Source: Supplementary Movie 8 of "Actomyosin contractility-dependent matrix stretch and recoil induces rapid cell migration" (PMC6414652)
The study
The authors seed cells in suspended synthetic matrices of electrospun dextran methacrylate fibres carrying the adhesion peptide cRGD, vary fibre alignment and stiffness, and study how single cells migrate.

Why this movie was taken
It tests the role of actomyosin contractility. NIH3T3 mouse fibroblasts are in aligned, intermediate-stiffness matrices with DMSO (control), 30 µM blebbistatin (myosin II inhibitor) or 1.0 nM calyculin A (myosin II phosphatase inhibitor, used to raise myosin II activity). Labelled clips appear to play in succession. Transmitted light (grey) was used for the blebbistatin studies to avoid photoinactivation by blue light; the opening DMSO clip is also grey. The calyculin A clip is fluorescence; by the colour code of the paper's similar movies, cyan is matrix fibres and magenta is cytoplasm. Coloured lines on it are not explained, but are probably cell tracks. 10x magnification; scale bar 100 µm. Methods give 10 min between frames; the printed clock is probably h:min and seems to restart with each clip.

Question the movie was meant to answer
Does changing actomyosin contractility alter how the cells move and how the surrounding fibres behave, and if so, how?

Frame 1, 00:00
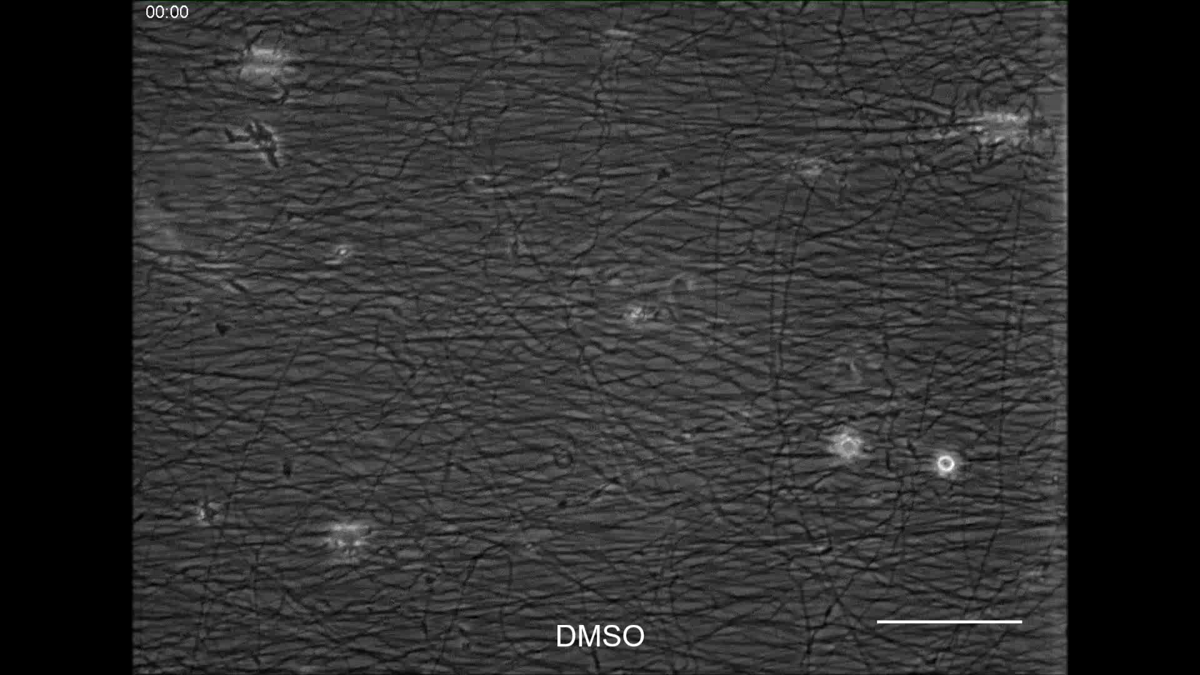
NIH3T3 fibroblasts sit sparsely in a suspended mesh of dextran methacrylate fibres, a stand-in for aligned fibrous stroma. Integrins bind the cRGD on the fibres and link them to actin, so myosin II filaments pulling on that actin load the fibres as well as the cell body. Because the fibres hang free, a pull can bend, stretch or gather them, and as they recoil or resist they can in turn affect how the cell advances. The experiment turns this motor down with blebbistatin, or up with calyculin A, which keeps myosin light chain phosphorylated. This DMSO clip sets the normal baseline.

At the start, most fibres share one axis, with some crossing it, and many look wavy, so they probably carry little tension. The cells differ in state. One is a compact, refractile sphere about 12 µm across, either not yet spread, rounded for division or dying; its neighbour is also roundish, with a more ragged margin. Other cells are blurred patches, several drawn out along the fibres. Around the cell near the right edge the fibres are dense and disordered, with straighter strands leading to it, which suggests it is already pulling, though a local irregularity in the mesh could look the same. One frame cannot show force or migration.

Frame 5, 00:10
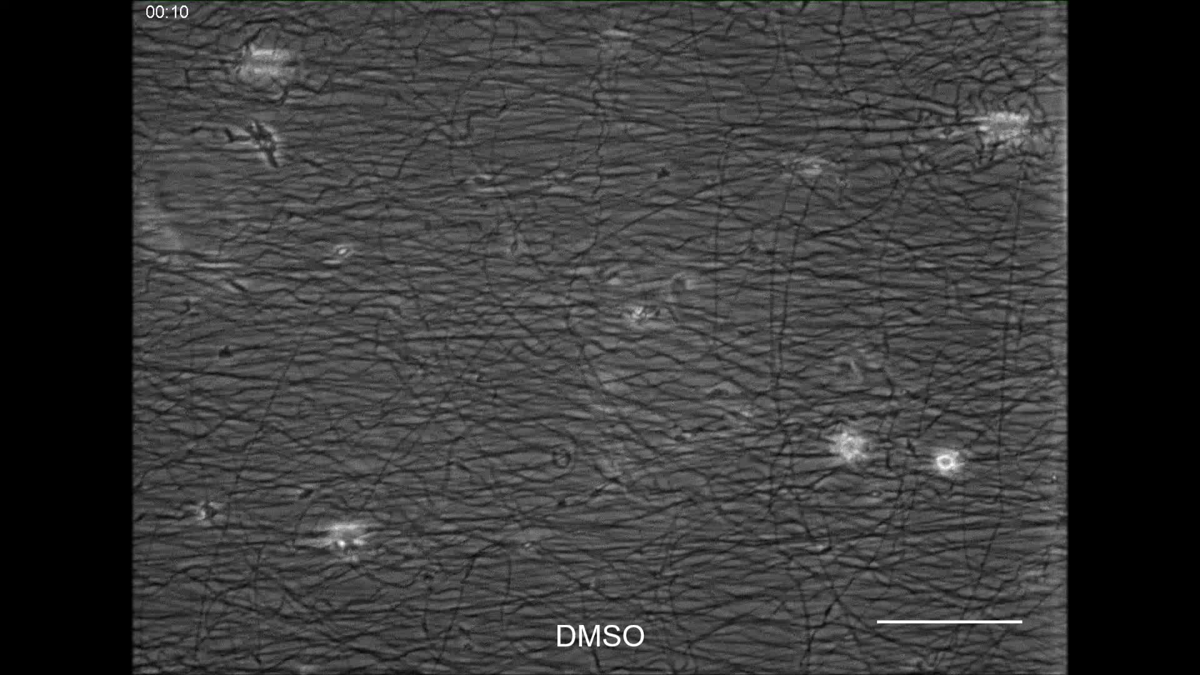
The control fibroblasts are already pulling on their fibres, although none has started to travel. Over this first 10 min step every cell stays roughly where it was, yet the strands on either side of the lower-left cell shift 1 to 2 µm toward it, and those beside the upper-left cell move about 2 µm its way. This inward drift, against a nearly still mesh elsewhere, is what integrin-linked actomyosin would produce as it reels fibres in. The cell near the right edge looks slightly more compact, the straight strands leading to it persist, and the fibres next to it also shift toward it, which supports the idea that it was pulling from the start.

The compact sphere changes most in shape, its smooth bright rim giving way to a ragged one with small projections. That would fit actin-driven protrusions or blebs probing nearby fibres at the start of spreading, though dying cells also bleb, and a slight focus change could blur the rim. The lower-left cell extends a little along the fibre axis, probably because integrin contacts, and so protrusion, are guided by the aligned strands. So contractility is loading the mesh before it moves the cells.

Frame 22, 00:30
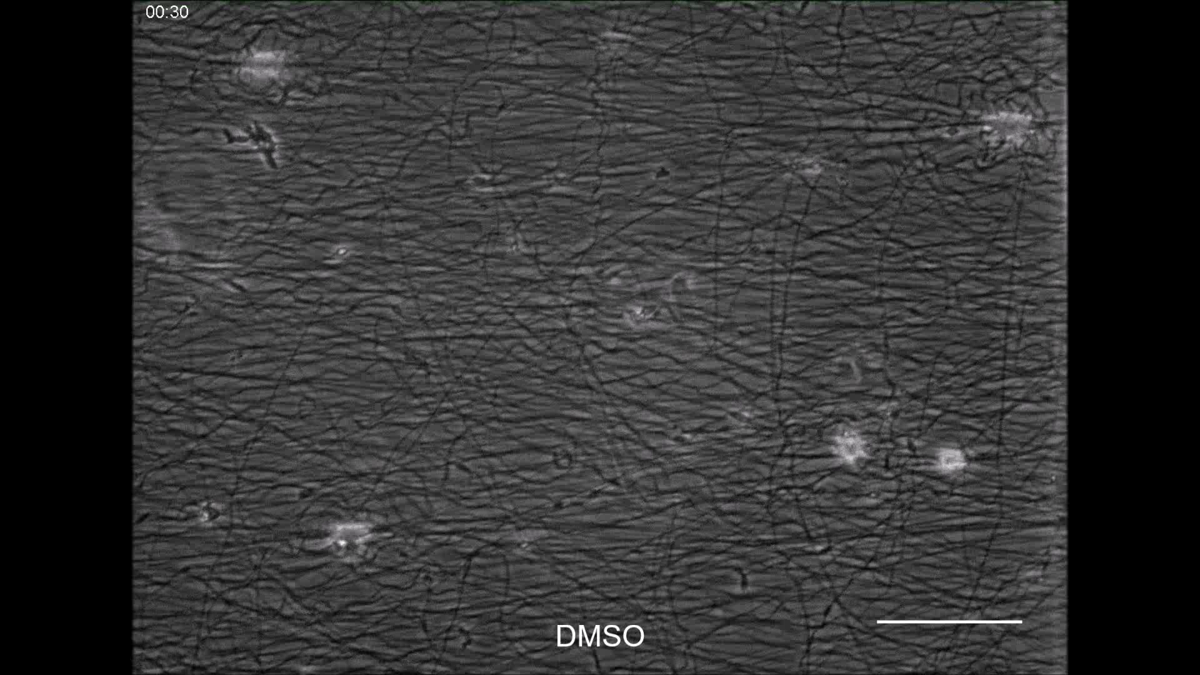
The formerly spherical fibroblast is probably beginning to attach and spread. Between 00:10 and 00:20 it loses its refractile ring and becomes a broader, squarish body, and at 00:30 it still has that shape, shifted only a few micrometres along the fibre axis. Rounded cells act as small lenses, so losing the ring suggests flattening, with new integrin contacts letting actin push the edge outward. A lasting focus change could mimic this, and blebbing before death is not excluded. Its ragged neighbour stays in place.

Other control cells keep reeling fibres in while their bodies hold still. Since the start, strands on both sides of the upper-left and lower-left cells have come roughly 3 to 5 µm closer, at about 1 to 2 µm per step, and curls are building beneath the upper-left cell. The lower-left cell keeps a lobe along the fibres on one side, a likely sign of stable grip there. Straight strands still lead to the cell near the right edge, and fibres beside it creep its way. Under DMSO, the mesh is being loaded before the cells change position.

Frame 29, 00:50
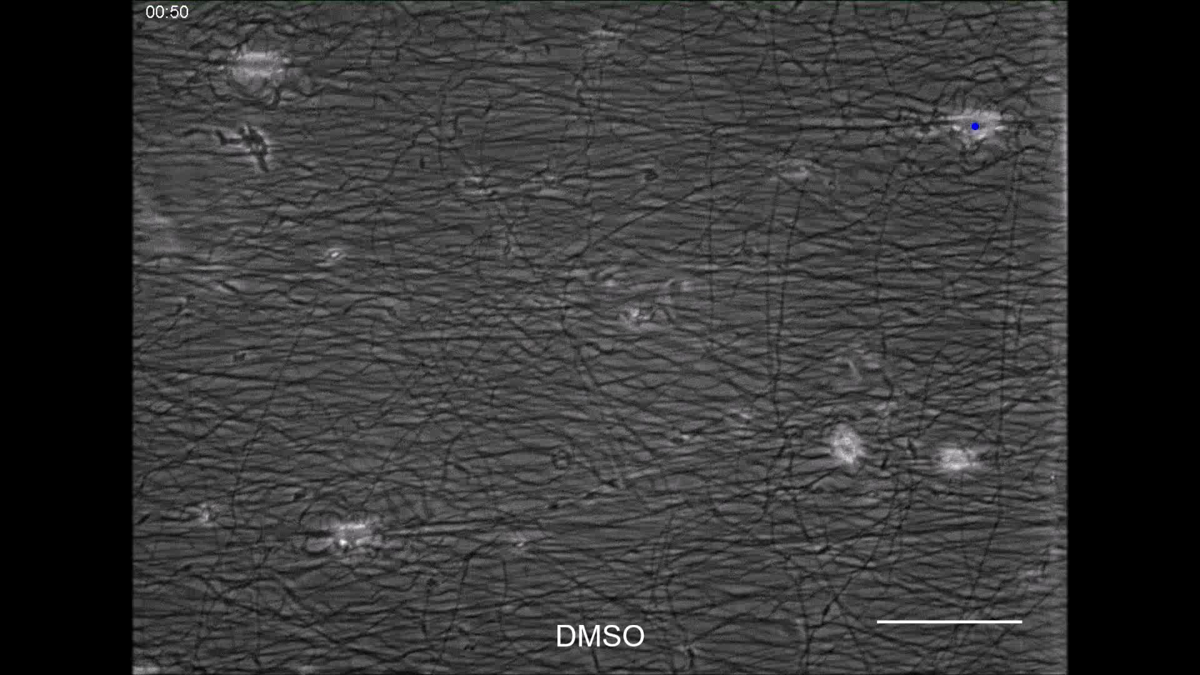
The fibroblast near the right edge has suddenly moved, most likely powered by recoil of the mesh it had been pulling. It held position through 00:40, then jumped roughly 20 µm along the fibre axis toward its straight strands within one 10 min step, whereas mesh fibroblasts typically crawl well under 1 µm/min. The surrounding mesh moved with it: landmarks across the upper half of the field shifted the same way by about 5 to 10 µm, while the lower cells barely moved or moved oppositely, so this is not simple stage drift. The kinked fibres around the cell also loosened.

Myosin II had probably stored elastic energy in stretched fibres ahead; if rear adhesions then slipped or detached, recoil would carry the cell forward. Rear detachment is not resolved, and a fibre breaking elsewhere could also release tension. This strengthens the earlier reading of sustained pulling.

The formerly spherical cell has lengthened along the fibres, supporting spreading.

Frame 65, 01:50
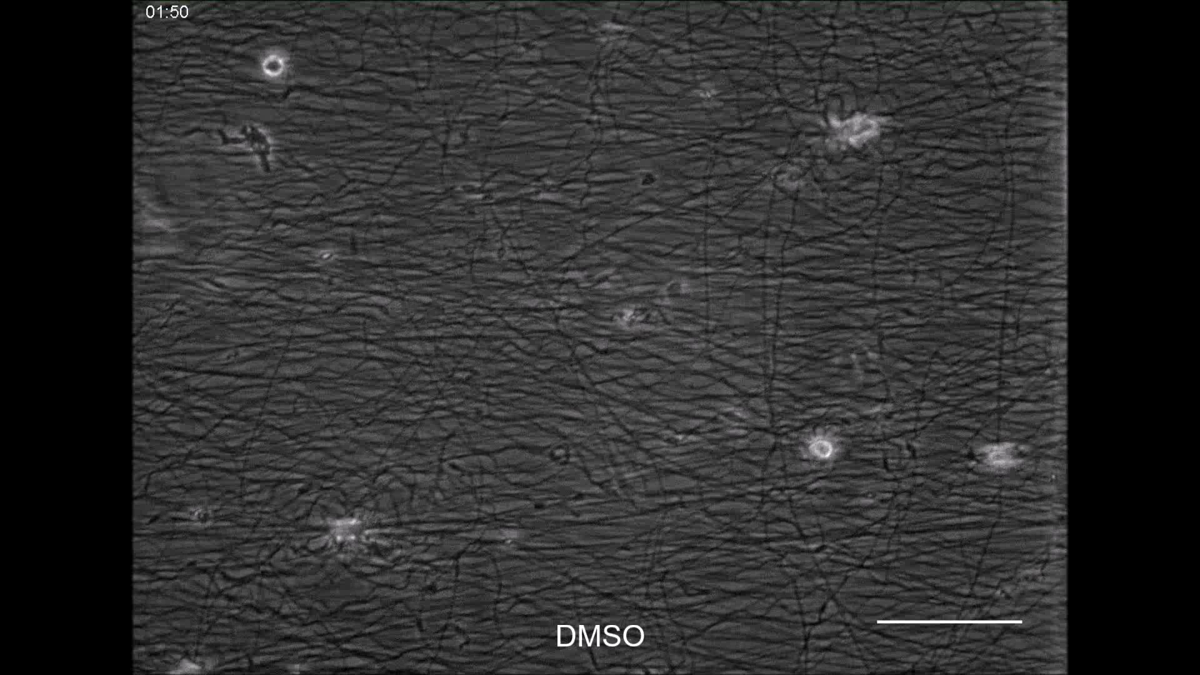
The control fibroblasts are alternating strain and release, and the mesh carries each release far beyond the cell. The right-edge cell's biggest jump came next: about 43 µm along the fibres between 00:50 and 01:00, with the strands ahead shifting 4 to 9 µm the same way, so the smaller shift at 00:50 was probably only a partial release. It then respread, kinking and gathering nearby fibres, and moved a further 40 µm or so over 50 min.

The upper-left cell let go next. By 01:10 it compacted and shifted about 20 µm one way, while the fibres on its other side sprang roughly 10 µm away from it, which fits grip failing on that side. By 01:20 it sprang about 30 µm back as a refractile sphere, and that mesh recoiled further. It then stayed put and its fibres nearly stopped moving: without grip it neither pulls nor migrates. The right-edge release had already moved the intervening mesh, so it may have helped trigger this one.

By contrast, the formerly spherical cell crept steadily, about 0.5 µm/min. Its ragged neighbour rounded by 01:40, possibly through detachment or mitotic entry. The lower-left cell barely travels but still draws fibres in from both sides, so pulling alone does not ensure movement.

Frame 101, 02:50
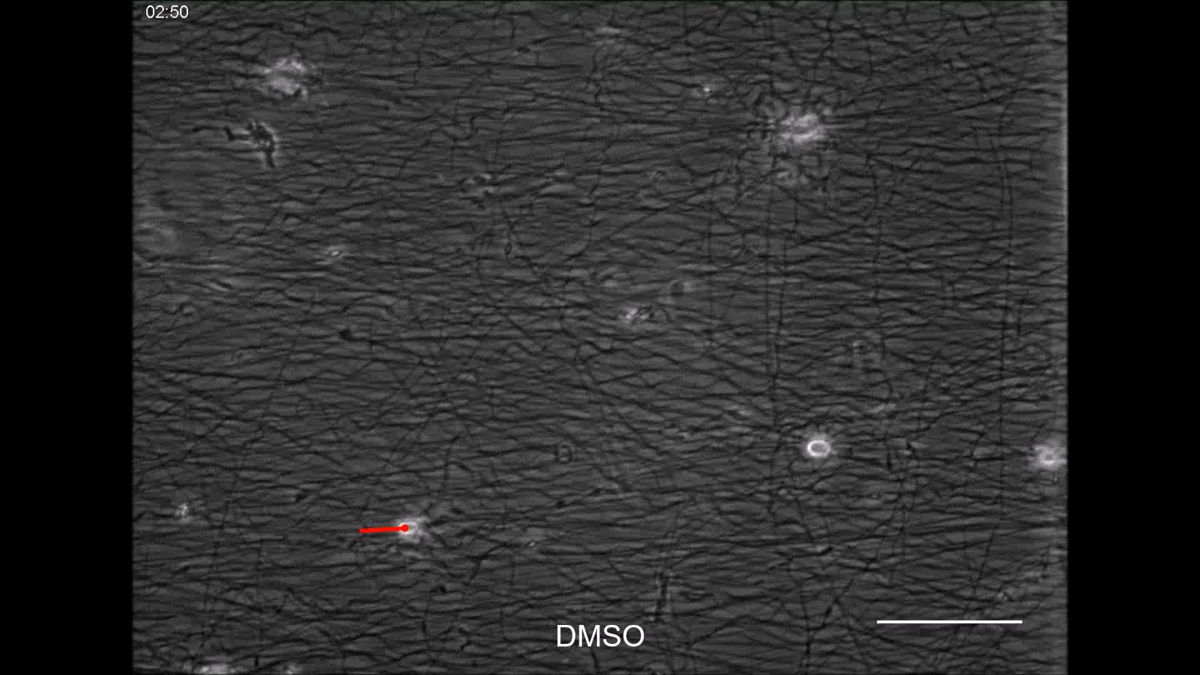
The lower-left fibroblast has now released its stored strain. It kept drawing fibres in from both sides through 02:30 while drifting only about 10 µm; by 02:40 those fibres had begun to slip back a few micrometres, and by 02:50 it sprang roughly 30 µm in one step toward the straight strands ahead of it, as the new track shows. Fibres ahead recoiled up to about 10 µm with the cell, while fibres behind moved about 3 to 8 µm the opposite way. That split is what losing the trailing grip on a stretched mesh should produce, and it suggests the long stillness was a loading phase. The cell became more compact and the kinked fibres relaxed.

The formerly spherical cell shows that steady crawling can also be interrupted: it jumped about 20 µm onward between 02:10 and 02:20, compacted, then slowed as it reached the edge of the field.

The upper-left sphere has respread since 02:20, and fibres on both sides are again moving about 2 to 3 µm per step toward it, so its earlier recoil cost it grip only temporarily. The cell that began near the right edge advanced about 35 µm in smaller steps while gathering more buckled fibres, probably reloading the mesh. The rounded neighbour became oval but shows no division, leaving mitosis or detachment unresolved.

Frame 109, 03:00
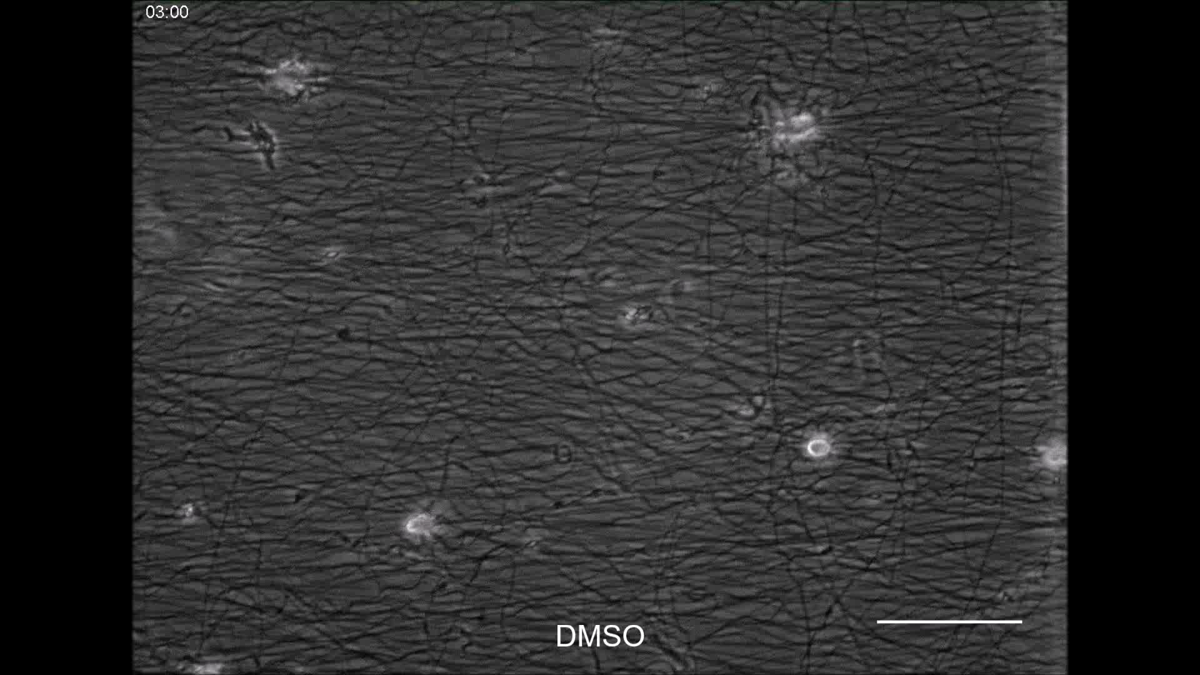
The lower-left fibroblast has finished its recoil and settled into a slow phase: after the roughly 30 µm spring it moves only about 7 µm further in the same direction. It is now a rounder body with a bright crescent rim and few kinked fibres around it, as expected if the stored strain is spent and few adhesions are pulling. The nearby mesh shifts by less than 1 µm, so the small advance is the cell's own, whether residual relaxation or new traction. The track is gone, so it probably marked just that jump.

The fibroblast that began near the right edge hardly travels but remains loaded on both sides: buckled fibres bunch at its leading side, while straight strands fan out behind it and creep about 1 to 2 µm its way. Straight trailing strands and slack leading ones are the arrangement expected just before a rear-led release. The upper-left cell broadens along the fibre axis and again pulls fibres about 2 to 3 µm toward itself from both sides, so myosin II is reloading the mesh there too. The rounded cell stays put without dividing.

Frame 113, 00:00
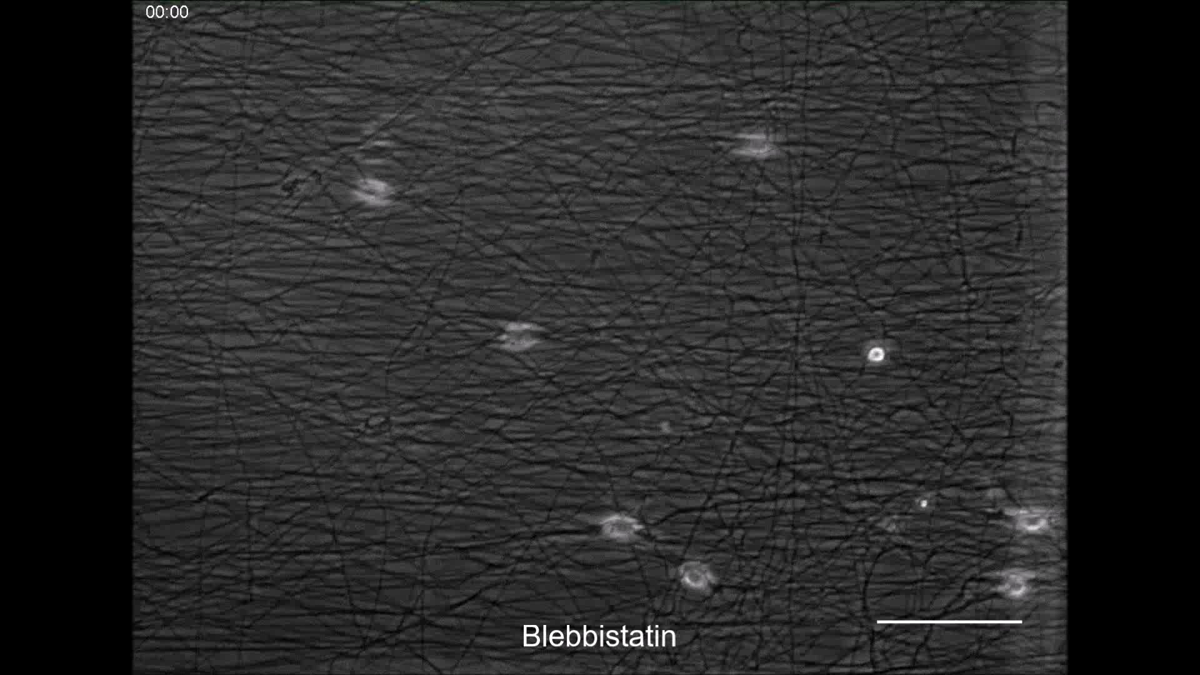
A new field of fibroblasts begins here, now under 30 µM blebbistatin, so differences from the last DMSO frame are not changes within one cell population. Blebbistatin holds myosin II in a state that binds actin only weakly. Integrins can still grip the cRGD and actin can still polymerise, but the cells should load the fibres much less.

Most cells are modestly spread, about 25 to 35 µm along the fibre axis, so attachment and fibre guidance probably persist. One is a refractile sphere about 12 µm across, probably poorly attached, dividing or dying. Fibres mostly run past the cells without the dense halo of kinked strands seen around the strongest DMSO pullers. This suggests weak traction, but some control cells also lacked halos, and fields vary.

If stored strain drives the jumps, these cells should show few sudden springs or fibre recoils, though slow, protrusion-led crawling could continue. A single frame cannot test that.

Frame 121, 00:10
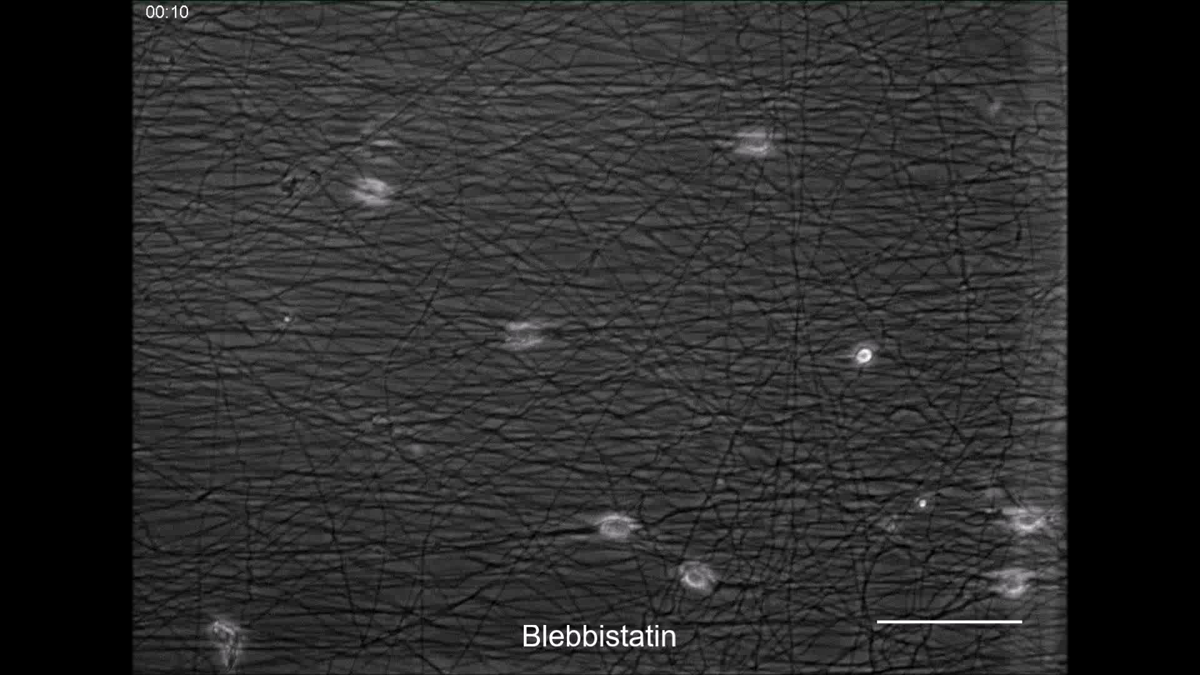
The blebbistatin-treated fibroblasts keep moving slowly along the fibres without any mesh-wide recoil, as expected if weakened myosin II stores little strain. Most spread cells shift by about 4 µm or less and remain elongated along the fibre axis. The strands around them stay within about 0.3 µm, whereas DMSO fibres moved 1 to 2 µm toward their cells in the equivalent first step. One 10 min step cannot rule out later springs, but the slow reeling-in that precedes them in DMSO is already missing.

The refractile sphere travels farthest, about 8 µm along the fibres. It stays round but now shows a faint, thin process on its advancing side. This could be an actin-driven protrusion finding cRGD, since actin polymerisation does not require myosin II. The fibres beside it do not visibly move, so mesh recoil is an unlikely cause, but a loosely held cell could also drift.

An irregular body appears near the lower-left corner with no visible path from a neighbour. It probably arrived from the fluid or another focal plane, as either a loose cell or debris, and is not evidence of rapid crawling.

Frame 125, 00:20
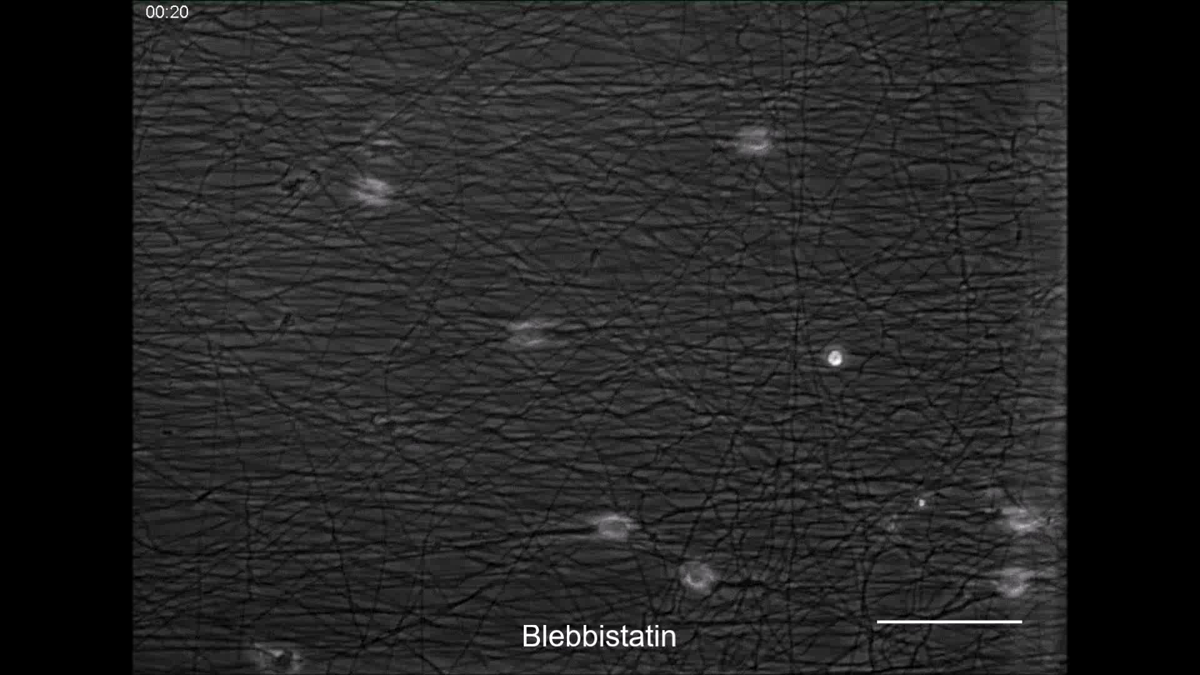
The blebbistatin-treated fibroblasts remain in two states: spread cells that hold their grip and barely travel, and one sphere that moves quickly without visibly loading the mesh. The spread cells again shift by less than about 4 µm, stay guided by the fibres and leave the strands beside them unchanged, as expected if weakened myosin II stores little strain.

The sphere goes about 20 µm further in the same direction, a DMSO-sized jump. It stays round, nearby fibre crossings stay put, and its thin process is no longer visible. This weakens the earlier suggestion of protrusion-led crawling. Loose attachment with drift or rolling along the fibres seems more likely, though the process could have anchored and then shortened, or a local fibre recoil between frames could have been missed.

The irregular lower-left body shifts about 40 µm and changes shape, supporting loose material. A dark strand beside the rounded lower cell looks more prominent, but a slight focus change could explain it, so I would not call it fibre recruitment.

